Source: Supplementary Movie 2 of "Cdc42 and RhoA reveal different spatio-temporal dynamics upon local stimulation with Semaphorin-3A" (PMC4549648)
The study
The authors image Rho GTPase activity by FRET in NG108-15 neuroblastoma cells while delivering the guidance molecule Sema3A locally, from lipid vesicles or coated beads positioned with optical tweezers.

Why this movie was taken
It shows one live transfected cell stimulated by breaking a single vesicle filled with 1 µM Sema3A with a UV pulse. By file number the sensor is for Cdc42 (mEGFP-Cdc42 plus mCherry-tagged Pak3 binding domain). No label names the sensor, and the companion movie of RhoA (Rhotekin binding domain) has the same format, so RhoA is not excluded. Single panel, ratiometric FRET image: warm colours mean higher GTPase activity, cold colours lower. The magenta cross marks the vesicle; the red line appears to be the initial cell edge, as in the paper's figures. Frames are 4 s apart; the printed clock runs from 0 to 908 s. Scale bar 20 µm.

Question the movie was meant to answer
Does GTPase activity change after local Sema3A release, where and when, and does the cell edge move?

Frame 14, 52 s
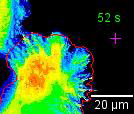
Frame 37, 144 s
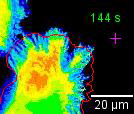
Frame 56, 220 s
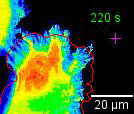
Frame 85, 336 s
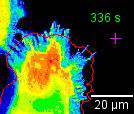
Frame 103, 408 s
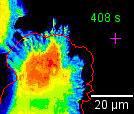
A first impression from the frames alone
The body-versus-lobe ratio seesaw happens early as well as late, using nearly the same two sites. Seen: the body patch is strong at 48-76 s, weakens at about 100 s when the lobe core peaks, and returns at about 128-144 s as the lobe core fades. At 640-756 s the body patch again fades as the lobe-base peak rises. The body site stays within a few micrometres of a spot already slightly raised at 0 s. The notes treat these as separate episodes. From 152 to 232 s both sites are high together, so the exchange is not obligatory. Inference: fixed sites that sometimes compete suggest anchored GEF platforms or organelles sharing limited Cdc42 or effector. Pinned thickness differences with cytoplasm moving between them are the main alternative.

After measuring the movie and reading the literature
Cell body and lobe signals briefly alternate
In the one Cdc42 sensor cell filmed, the signal over the cell body falls when that in a nearby lobe rises, over about two early swings and once late; whether the two regions share a limited supply, or the sensor proteins and cell thickness shift, is untested.

This rests on one Cdc42 cell, and the cause cannot be tested: no donor, acceptor, height or nuclear-marker movie was published.

A cell facing a puff of Sema3A pulls in its near side and pushes out a lobe elsewhere. The first reader saw the warm Cdc42 colour swap between the cell body and that lobe, early and late, and suggested two anchored platforms competing for a shared supply.

The swaps are in the pixels. The body falls from 204 to 192 while the lobe core rises from 182 to 210 hue units, and both reverse by 132-148 s; noise is 1-2 units. After linear detrending, 4 of 4 early turning points pair in antiphase, about two swings, flipping across a band 10-13 µm along the path. One late crossing follows, 600-640 to 750-780 s. With the lobe core, 2448 of 2592 box placements show the early swing, return and late crossing; with the lobe base only 612 of 2880 do, because the base does not fall back early. A neighbour cell does not follow, and the RhoA movie, a different cell, shows no comparable swings.

Much goes against a general rule. Over the whole movie body-core correlation is only -0.03 to -0.27 (p 0.06-0.42), body-base -0.23 to -0.43 and dependent on detrending. Many pixel pairs do as well. Both sites rise together to 216-236 s, and the lobe spot moves 4 µm.

The source paper shows part of this. Figure 7C is the same cell rotated; it prints body, lobe, body and plots the lobe alone. Figure S3G plots out-of-phase regions in another cell. The body's antiphase trace and the late crossing are what is left. I first read this as a wave returning from lobe to body; the band where the sign flips weakens that.

The body patch lies over a dim oval in the donor inset, probably the nucleus, where a two-protein ratio is hard to read. That is inference, and the cell centre is blue in Figure 3A, so the nucleus is not warm in every cell.

The movie clock is doubtful: movie 96 s looks like figure 200 s by eye. On the figure clock the early 76-84 s spacing would be near 160 s, close to the reported 155 s.

I commit to a reported Cdc42 oscillation with the body out of phase (45%), then movement of cytoplasm or probe (30%), competition for a limited pool (about 12%) and coincidence (10%).

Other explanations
1. Height, volume or probe-proportion change, with cytoplasm moving between body and lobe, about 30%. For: two-protein sensor, widefield imaging, antiphase with a fixed node suits transfer between compartments, lobe bulges as its signal peaks. Against: brightest donor zone (bottom) is green, so ratio does not simply follow thickness. Needed test: donor and acceptor traces; cannot be run.

2. Two sites competing for limited Cdc42 or effector (first reader), about 12%. For: 4 of 4 early turning points in antiphase, 1 late crossing, body spot stationary. Against: whole-movie r weak and dependent on detrending; both sites rise together to 216-236 s; lobe site shifts 4 µm; base does not fall back early (648 of 2880 placements). Joint rise is not decisive, since a shared upward trend can hide competition. Anchored GEF platforms or organelles: no marker at all.

3. Independent fluctuations that happen to alternate, about 10%. For: surrogate p 0.06-0.42 (core); 8% of pixel pairs are as anticorrelated; few cycles. Against: 4 of 4 timing.

4. Display rescaling, compression or drift, under 3%. Opposite signs within one frame; neighbour cell does not follow.

Simple travelling wave between lobe and body: weakened by the node, though lag correlations of +0.4 to +0.6 at 40 s fit it as well as an oscillation of about 80 s.

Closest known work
Nearest: PMC4549648 (opened, source). Same: this cell's early sequence in Fig. 7C and out-of-phase regions in another cell in Fig. S3G. What is left: the body's antiphase trace over about two early swings, and one late crossing, in one cell.

PMC11259211 (opened, passages): fission yeast ends show anticorrelated Cdc42 activity and compete; Arp2/3-dependent endocytosis is needed. Same: two sites in antiphase. Differs: repeated cycles at cell tips, CRIB probe, perturbations.

PMC8418531 (opened, passages): ratio artefacts in thin, dim regions, including a two-chain Cdc42 sensor. Concerns edges, not the nucleus.

Abstracts only: PMC5916526, PMC8116050, PMC4728132 (competition or coexistence of polarity sites, theory and yeast); PMC4766498 (Rho GTPases at fibroblast edges).

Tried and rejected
- Global rescaling or drift: rejected with neighbour-cell and lower-body ROIs.
- Duplicate or spliced frames: no zero steps or cuts in the frame differences.
- A whole-movie seesaw rule: five detrending widths, surrogates, lags, pixel-pair background; weak and width-dependent.
- Dependence on ROI choice: tested with 2592 and 2880 placements; core robust, base return not.
- My own first account, a retrograde wave from lobe to body: weakened by turning-point timing.
- Identical lobe site early and late: shifts about 4 µm.
- Nucleus always warm with this sensor: not supported by Fig. 3A.
- Not possible: donor, acceptor or height traces; exact clock remapping (figure pixels unavailable to the script, matches by eye).

